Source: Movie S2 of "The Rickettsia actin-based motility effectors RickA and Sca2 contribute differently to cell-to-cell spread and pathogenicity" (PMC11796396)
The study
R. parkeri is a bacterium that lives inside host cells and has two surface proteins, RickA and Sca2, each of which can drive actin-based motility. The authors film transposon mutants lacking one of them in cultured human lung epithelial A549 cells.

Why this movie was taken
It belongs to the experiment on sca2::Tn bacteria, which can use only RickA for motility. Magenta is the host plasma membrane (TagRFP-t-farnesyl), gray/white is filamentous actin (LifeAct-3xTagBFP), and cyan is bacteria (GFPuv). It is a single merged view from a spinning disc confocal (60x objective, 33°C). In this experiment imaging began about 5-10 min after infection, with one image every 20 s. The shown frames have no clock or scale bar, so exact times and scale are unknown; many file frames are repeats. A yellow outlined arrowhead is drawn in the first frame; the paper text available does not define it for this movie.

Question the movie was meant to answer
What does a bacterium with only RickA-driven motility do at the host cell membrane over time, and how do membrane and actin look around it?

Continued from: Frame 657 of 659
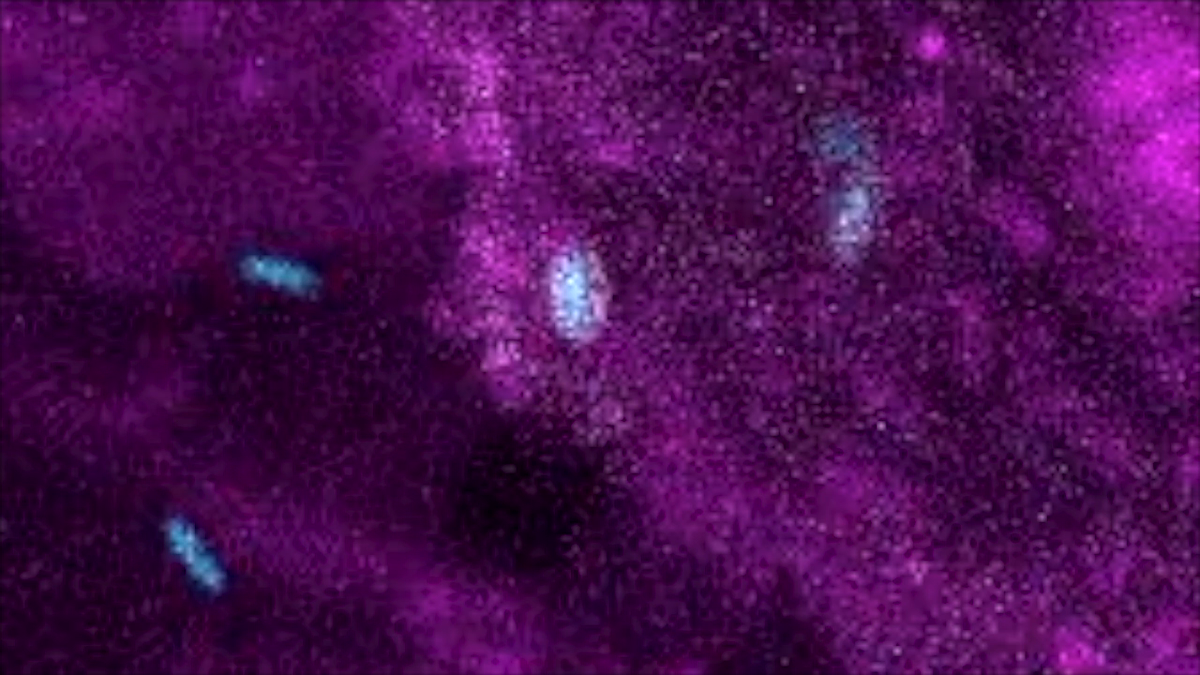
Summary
*R. parkeri* moves by recruiting host actin. Without Sca2, propulsion here probably relies on RickA activating Arp2/3. Times are file frames; each image is repeated 12 times and the next comes 20 s later, so the movie spans about 18 min.

Until frame 181, the arrowheaded bacterium stayed near a cycling host edge, overlapped by LifeAct without a clear tail. By 193 it was motile with a one-sided tail, and by 205 it had turned sharply toward the edge. It stalled for one image (217), was deflected and rebuilt its tail (229), pushed past the main lamella (241) and separated from its dimming tail (253). In every running step it covered about 1.4 body lengths, roughly four per minute. From 265 it was out of plane, while a thin LifeAct strand ran from the edge to its last position and became the outer leg of an actin-rich arch (277–301).

At 337–349 a LifeAct focus appeared at the strand's end and gained GFPuv. It was reeled back to the margin by 385–409, its actin coat peaking at 421. It became a recognizable rod and stayed coated and nearly still to the end. Bare bacteria mostly drifted.

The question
A sca2::Tn bacterium makes a short, turning run to the membrane, stalls, deflects, then pushes outward. LifeAct forms a dense, curved tail that thins at its older end and is left at the margin. Farnesyl-labelled membrane is enriched along that tail, but no complete sleeve is resolved. The strand, and the GFPuv-carrying focus drawn in from its end, make a protrusion that collapses into the original cell the best reading. The bacterium was hidden for over two minutes, so its identity is probable, not proven. In the companion movie of RickA-driven spread, by contrast, a membrane- and LifeAct-rich tail stays behind the bacterium for over two minutes as it extends several micrometres. No engulfment is seen here, and one bacterium cannot define RickA's general behaviour.

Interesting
1. Motility begins abruptly (181–193), after the farnesyl signal on the bacterium's inner flank has already faded (by 169). Vacuole escape, which other work shows aids actin-tail formation (PMC9237051), could have exposed RickA to cytosolic actin, or an existing coat could have broken symmetry. Confidence in the onset is high, in its cause low. Faster 3D imaging with a membrane-damage marker such as galectin, plus Arp2/3 inhibition, could separate these.

2. The bacterium separates from its tail beyond the edge (253), yet LifeAct later fills a strand across that gap (277–289). Assembly may stop within a protrusion, leaving it open to collapse under membrane tension. Confidence is moderate, since a tilted tail could be out of focus and the strand could be a retraction fibre. Z-stacks with labelled Arp2/3, and altered membrane tension, would test this.

3. The returned bacterium gains a bright actin coat (LifeAct rises about fivefold, 349–421), which then dims but persists without motility. RickA may be building a balanced coat, or host cortex may be caging it. Confidence in the lack of sustained motility is high, in the mechanism low. LifeAct photobleaching recovery, RickA localization, and acute Arp2/3 or myosin inhibition could distinguish them; continuous 3D tracking would establish whether it is the earlier runner.

